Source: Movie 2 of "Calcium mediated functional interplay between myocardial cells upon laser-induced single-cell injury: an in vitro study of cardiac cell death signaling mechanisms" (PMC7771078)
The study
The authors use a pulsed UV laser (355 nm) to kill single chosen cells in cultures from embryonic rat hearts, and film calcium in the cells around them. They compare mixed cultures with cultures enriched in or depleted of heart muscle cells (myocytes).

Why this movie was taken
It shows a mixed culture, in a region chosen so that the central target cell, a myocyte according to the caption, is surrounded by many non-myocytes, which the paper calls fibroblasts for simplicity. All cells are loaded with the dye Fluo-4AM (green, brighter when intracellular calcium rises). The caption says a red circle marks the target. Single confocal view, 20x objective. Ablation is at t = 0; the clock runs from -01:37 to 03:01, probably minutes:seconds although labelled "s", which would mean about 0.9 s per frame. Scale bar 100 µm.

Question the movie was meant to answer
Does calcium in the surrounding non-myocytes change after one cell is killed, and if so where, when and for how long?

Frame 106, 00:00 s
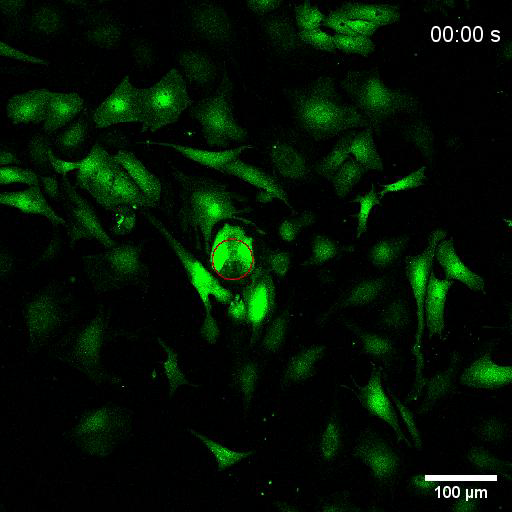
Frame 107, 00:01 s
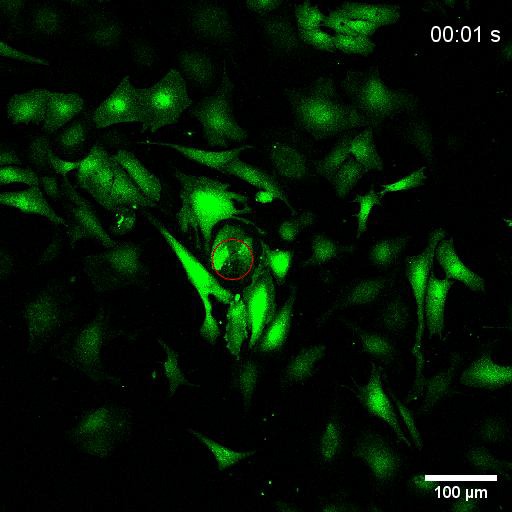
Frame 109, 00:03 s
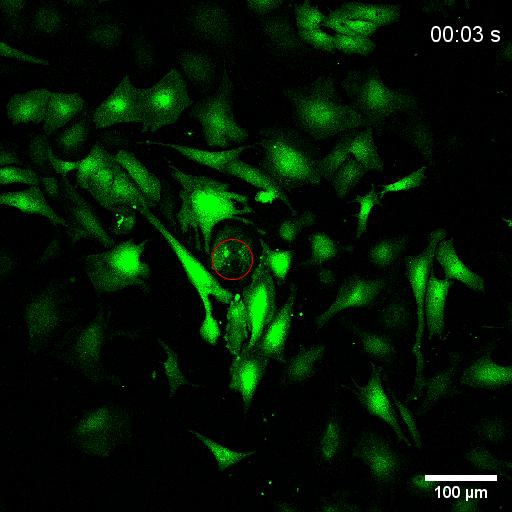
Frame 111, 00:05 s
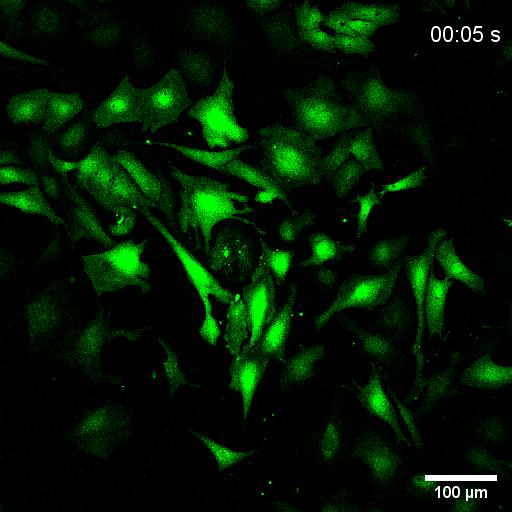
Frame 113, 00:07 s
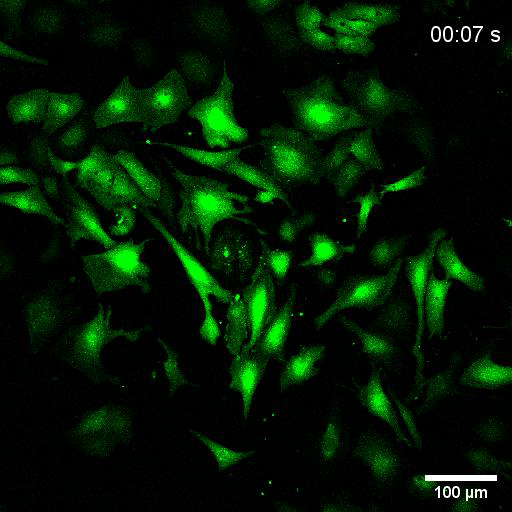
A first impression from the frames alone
The front slows like diffusion but reaches too far, too fast for a simple small-molecule threshold. Seen: first responses reach about 115 µm by 1 s, 195 µm by 4 s, 240 µm by 5 s, 300 µm by 9 s and nearly 400 µm by 16 s. Distance squared over time is thus roughly constant near 10,000 µm²/s. Established: ATP in water diffuses at a few hundred µm²/s, so the front must mark a level far below the released amount, or transport is assisted. Inference: a large release by the myocyte, fluid motion from the rupture, or ATP re-release by responders could each produce this. A constant-speed relay alone fits less well because the front decelerates.

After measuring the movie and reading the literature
Injury signal slows with distance, like diffusion
After one heart cell is killed by laser, 35 of 65 measured neighbouring cells light up with calcium in an order and at a falling speed that a simple diffusing substance could explain without help, although which substance carries the signal was not tested and the source paper instead describes a near-constant speed.

What cannot be settled comes first: no movie here blocks ATP, receptors or flow, so the messenger is untested. What can be settled is the shape of the front.

When the central myocyte is destroyed, calcium rises in 35 of 65 measured surrounding cells, almost strictly in order of distance (Kendall 0.83). The 30 that stay quiet are mostly brighter at rest. The first reader saw the front slow, with distance squared over time near 10,000 µm²/s. This is confirmed. With scan-line timing corrected, that ratio stays between 7,700 and 12,300 µm²/s out to 360 µm while average speed falls from 97 to 22 µm/s. The exponent is 0.32-0.46, and 0.40 without segmentation. Predicting held-out cells, constant speed misses by 76-78 µm, constant speed with a head start by 39-41, a square root by 30-31, and a diffusing pulse with D fixed at 300 µm²/s by 27.

The second half of the claim, too far and too fast for a small molecule, is not supported. A pulse far above threshold does not obey r² = 6Dt; a logarithmic factor carries it much further. Ordinary D of 200-480 µm²/s fits, and 1,000 or more fits worse. With 0.05-0.1 pmol ATP, an assumed content, the threshold is tens to a few hundred nanomolar. Neither re-release nor rupture flow is required, but neither is excluded.

Some results point the other way. Fold change hardly falls with distance. One edge cell at 466 µm and six distant blocks rose too early. Movie 3, one fibroblast ablation, also slows (exponent 0.44-0.49), but its peak-time speed is nearly flat to 170 µm, D = 300 fits it less well than a square root, and it needs a much smaller release. A partial relay therefore keeps real weight. A gap test found isolated cells no later than predicted, with low power.

The paper shows this wave in Fig 5 but calls its speed almost constant and argues against diffusion in fibroblasts. Its measure, radius over time of ring maximum, partly hides the slowing: on raw rings of this movie it falls from 38-53 to 11-17 µm/s, yet looks nearly flat between 110 and 270 µm. I compare one movie with their eight isolates.

The biology is of a known kind: laser injury in endothelium gives a slowing front consistent with ATP diffusion, and astrocytes show a passive distal ATP wave. What is left is a reinterpretation for cardiac non-myocytes, resting on two events.

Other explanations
1. ATP diffusion plus partial re-release by responders (0.28). For: nearly constant fold change; Movie 3 outruns D = 300 at long range; A549 precedent. Against: a dominant relay predicts constant speed and rise time; isolated cells are not late. A weak or fading relay is not excluded.
2. Fluid motion or cavitation giving a head start (0.09). For: 60-90 µm reached within one frame; a 118 µm offset plus constant speed reaches rmse 36 µm. Against: higher leave-one-out error (39-41 vs 27 µm), no clear directional bias, slowing persists beyond 110 µm (exponent 0.34-0.41).
3. Constant-speed wave by contacts or membrane potential (0.05). Against: from the source it is the worst of the simple laws in both movies. For: Movie 3 peak speeds are nearly flat to 170 µm.
4. Artefact of timing, scan delay, thresholds or choosing responders (0.03). Against: uniform frames, scan correction, same result with 20% or 50% rise and with cells or blocks.

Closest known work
Nearest: PMC13738708 (opened; abstract only). Single-cell laser injury in endothelium; the Ca2+ front spreads fast, slows, stops at 197 µm, needs extracellular ATP beyond the first ring, kinematics consistent with ATP diffusion. Left as new here: cardiac non-myocytes, reach of at least 360 µm, and a disagreement with this paper's own constant-speed reading.
PMC5640625 (opened, passages): astrocytes, distal slower wave by passively diffusing ATP; differs in stimulus and gap-junction proximal phase.
PMC4686426 (opened, passages): 300 µm wound, apyrase inhibits the Ca2+ response; no front law in the passages read.
PMC2857883 (opened, passages): scrape wave, ATP released by bystanders; precedent for rival 1.
A 2017 release-and-diffusion wound paper recalled from memory was not found: a lead only.

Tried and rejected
First block fit failed on an infeasible start and was rerun. Enhanced transport (D >= 1000) fits too poorly. Relay test by gap to nearest earlier responder: no effect, low power. Sector test for flow: no clear bias, few cells per sector. Movie 1: unusable. Movie 3 with and without outliers: exponent unchanged, but model ranking against a line with offset changes. Ring-peak speed reproduced: it partly hides the slowing.

